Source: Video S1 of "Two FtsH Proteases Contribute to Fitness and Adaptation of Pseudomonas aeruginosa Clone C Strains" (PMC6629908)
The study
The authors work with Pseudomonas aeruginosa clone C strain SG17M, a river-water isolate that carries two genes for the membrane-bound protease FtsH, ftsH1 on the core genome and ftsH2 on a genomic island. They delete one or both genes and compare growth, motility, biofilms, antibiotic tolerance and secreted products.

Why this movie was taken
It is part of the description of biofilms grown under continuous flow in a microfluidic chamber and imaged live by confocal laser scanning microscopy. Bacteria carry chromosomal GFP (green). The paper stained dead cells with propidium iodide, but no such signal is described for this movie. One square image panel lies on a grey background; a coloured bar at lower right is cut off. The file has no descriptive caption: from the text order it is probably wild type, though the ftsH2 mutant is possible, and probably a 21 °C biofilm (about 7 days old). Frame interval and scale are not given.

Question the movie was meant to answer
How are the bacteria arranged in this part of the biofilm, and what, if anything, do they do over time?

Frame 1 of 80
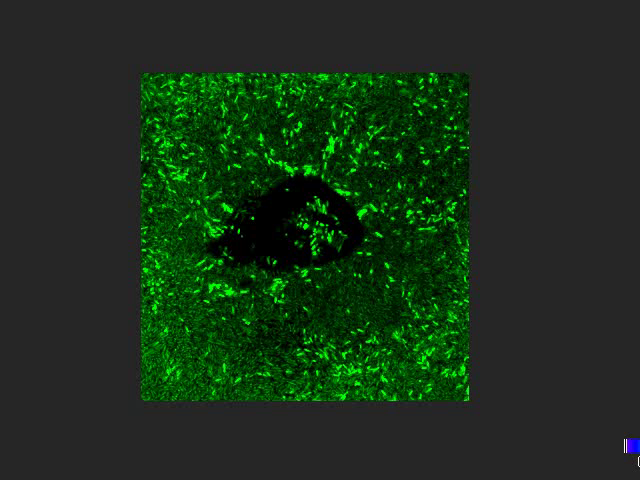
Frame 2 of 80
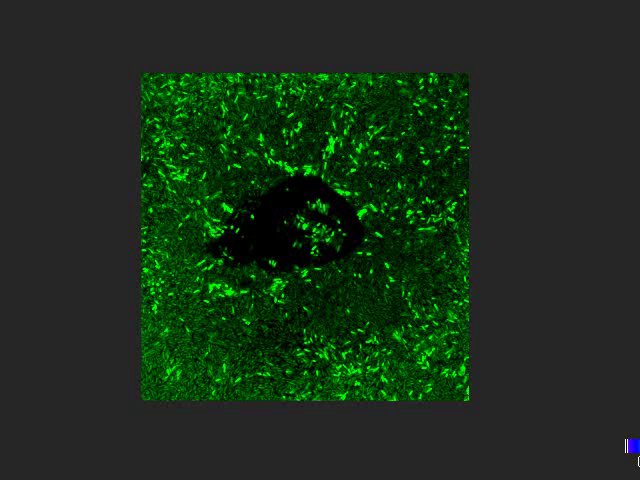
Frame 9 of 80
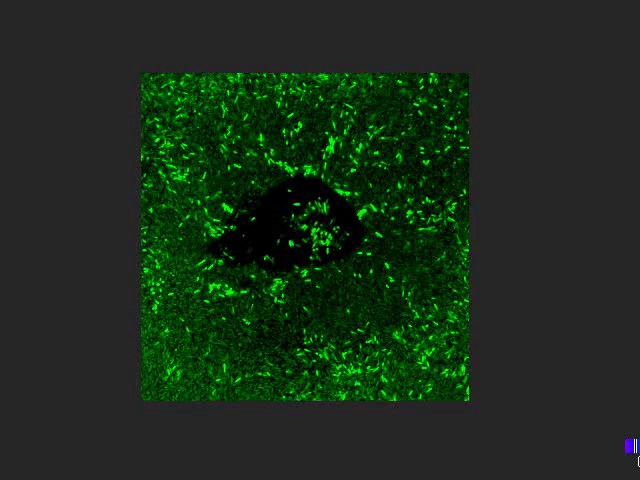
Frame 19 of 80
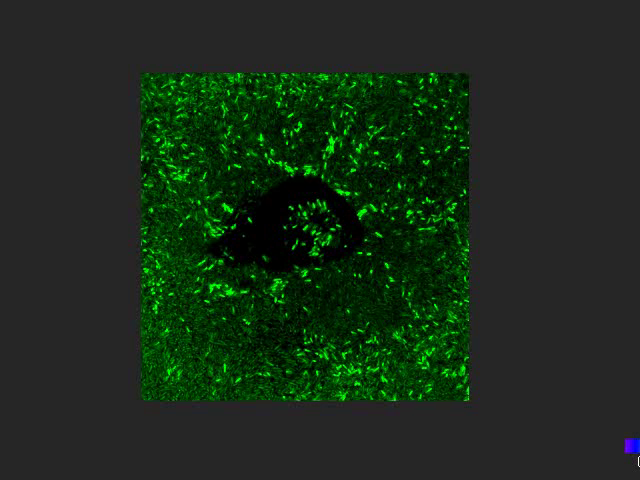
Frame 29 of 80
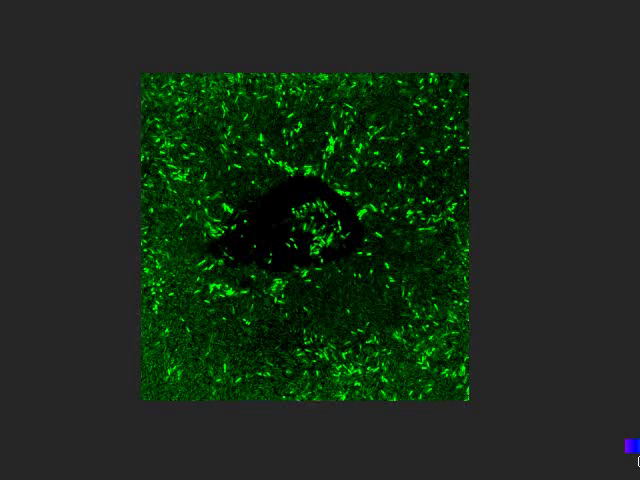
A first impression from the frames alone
Mobile cells keep to a bounded territory although open space lies beside them. In the frames, cavity rods turn, shift and enter or leave the section from frame 2 on. The group nevertheless stays on the same side of the cavity, keeps about the same extent, and is separated from most of the wall by a margin that hardly fills. Swimmers free in fluid would be expected to explore the margin, and loose cells in steady flow would drift one way. In other P. aeruginosa colonies, swimming cells occupy a cavity poor in Psl inside an immobile wall (PMC2654510). That work does not by itself explain a group that fills only part of its cavity. Inference: an invisible soft gel (eDNA or polysaccharide), sheltered recirculation, or a rounded loose aggregate cut by the section holds the group. The margin could equally be cell-free matrix that excludes cells.

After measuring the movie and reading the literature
Moving bacteria stay within part of biofilm hole
In one hole in one biofilm movie, a group of moving bacteria spreads over a sharp-edged area within the first frames and then hardly passes its edge, leaving a dark gap almost empty; what keeps them there was not tested, but published work in the same species suggests unlabelled dead cells and DNA.

What keeps these cells in place was not tested and cannot be from this file. What can be counted is where they go.

The movie shows a hole in a biofilm with a still wall and a group of moving rods inside. The first reader's observation holds. The group spreads over its area quickly, then stops: the area covered by detected cells grows only 13% after frame 20 (3,466 to 3,927 px). Of 1,744 later detections, 13 lie more than 3 pixels outside the early territory and none more than 7 pixels, about one cell length; an even spread would put about 613 beyond 3 pixels. Of 333 later track starts, 6 are beyond it. These are repeated views of about 29 cells per frame in one cavity.

Limits count too. The margin nearly vanishes along part of the lower edge, and a lone cell sits in the upper-left margin early on. Strays rise from 0.2 to 1.5% across the movie.

Could the cells simply be slow? Walks at the slow rate from the longest tracks stray as little in 11 of 40 runs, but cover far less area than the real cells by frame 20. Faster walks cover enough but do not stop: 0 of 40 runs stray as little at each of three rates. These simulations leave out cells entering through the section, and most real tracks last two frames, so this favours a bounded territory without proving a barrier. No net drift or rotation was found, against flow.

Video S2 only partly repeats this. In its two cavities mobile cells fill over 80% of the space. One has a wide dark crescent that is sparse but not empty: 2.4 moving detections per frame against 13.4 centrally, in 30 of 32 frames. A wide, nearly empty margin is therefore shown in 1 of 3 cavities.

The source paper calls these pre-seeding-dispersal structures 'filled with motile bacteria' and describes no margin; its Fig 4B side view shows faint cells in part of a dark void.

The nearest paper I opened, PMC2654510, states that dead cells and extracellular DNA fill the voids and surround the swimming cells. Such material would be black here, and I think it the likeliest account, at about even odds. Against it, no red is evident in the Fig 4B void although the legend mentions propidium iodide, but whether that sample was stained is unclear. What remains new is a counted, stable territory in one cavity: a new case of a known kind.

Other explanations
1. Rounded loose aggregate or fluid pocket whose shape in depth sets the outline (about 20%). For: cells appear and vanish constantly (median track 2 frames), and Fig 4B shows faint cells in only part of a basal dark void. Against: nothing decisive; no z-stack of this field.
2. Slow local motion with no barrier (about 15% as the whole explanation). For: walks at the slow long-lag slope (0.66 px2) stray as little as the cells in 26 of 100 and 11 of 40 runs. Against: these walks cover only 2,054 px by frame 20, against 3,466 observed; walks at 2.5 px2 or more stray as little in 0 of 100 (2.5) and 0 of 40 (2.5, 5 and 8). Caveat: the simulations do not include cells entering through the section, which inflates observed coverage.
3. Sheltered recirculation (about 4%). Against: no net rotation or drift; slow mixing.
4. Low-oxygen, chemical or other avoidance of the margin by free swimmers (about 10%): not tested; a sharp edge and filled small pockets argue against it.
5. Compression or display artefact (about 1%): the lone margin cell shows that bright cells survive.

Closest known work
PMC2654510 (opened; text only, figures not viewed). Same: in P. aeruginosa (PAO1, WFPA801), swimming cells lie in a Psl-poor cavity inside an immobile wall, and dead cells plus eDNA fill the voids and surround the swimming cells. Differs: stained; in the passages read, no occupancy boundary or cell-motion counts. What is left as new: the counted, stable, sharp territory in one SG17M cavity and its early saturation. The first reader cited this paper as not explaining a partly filled cavity; its Fig 6B text offers that explanation.
PMC10746223 (opened): native dispersion leaves central voids; brightfield scoring, no motion or margin.
PMC13584717 and PMC6841743 (abstract openings only): motility switch at dispersion; molecular diffusion in microcolonies. Eight searches gave no closer paper; older non-PMC seeding-dispersal papers were not reachable.

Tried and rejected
My first title, that cells jitter in place, was dropped: the slow-motion statistics come from long tracks (63 of 475), median track length is 2 frames, and coverage of the territory is faster than a walk at the linked step size gives (3,466 against 2,711 px at frame 20). Drift, rotation and bleaching rejected as causes. A single-step edge-crossing null (5.0 expected, 3 detected) did not discriminate. A free-walk count (88 against 9) was dropped as circular. In a check a walk at 2.5 px2 reached a late area like the real one (62% of runs no larger), so late area alone does not discriminate; saturation and excursion counts do. First tracking run gave no output. Occupancy-window correlations 0.56-0.78 had no null. No speeds given: interval and scale unknown.

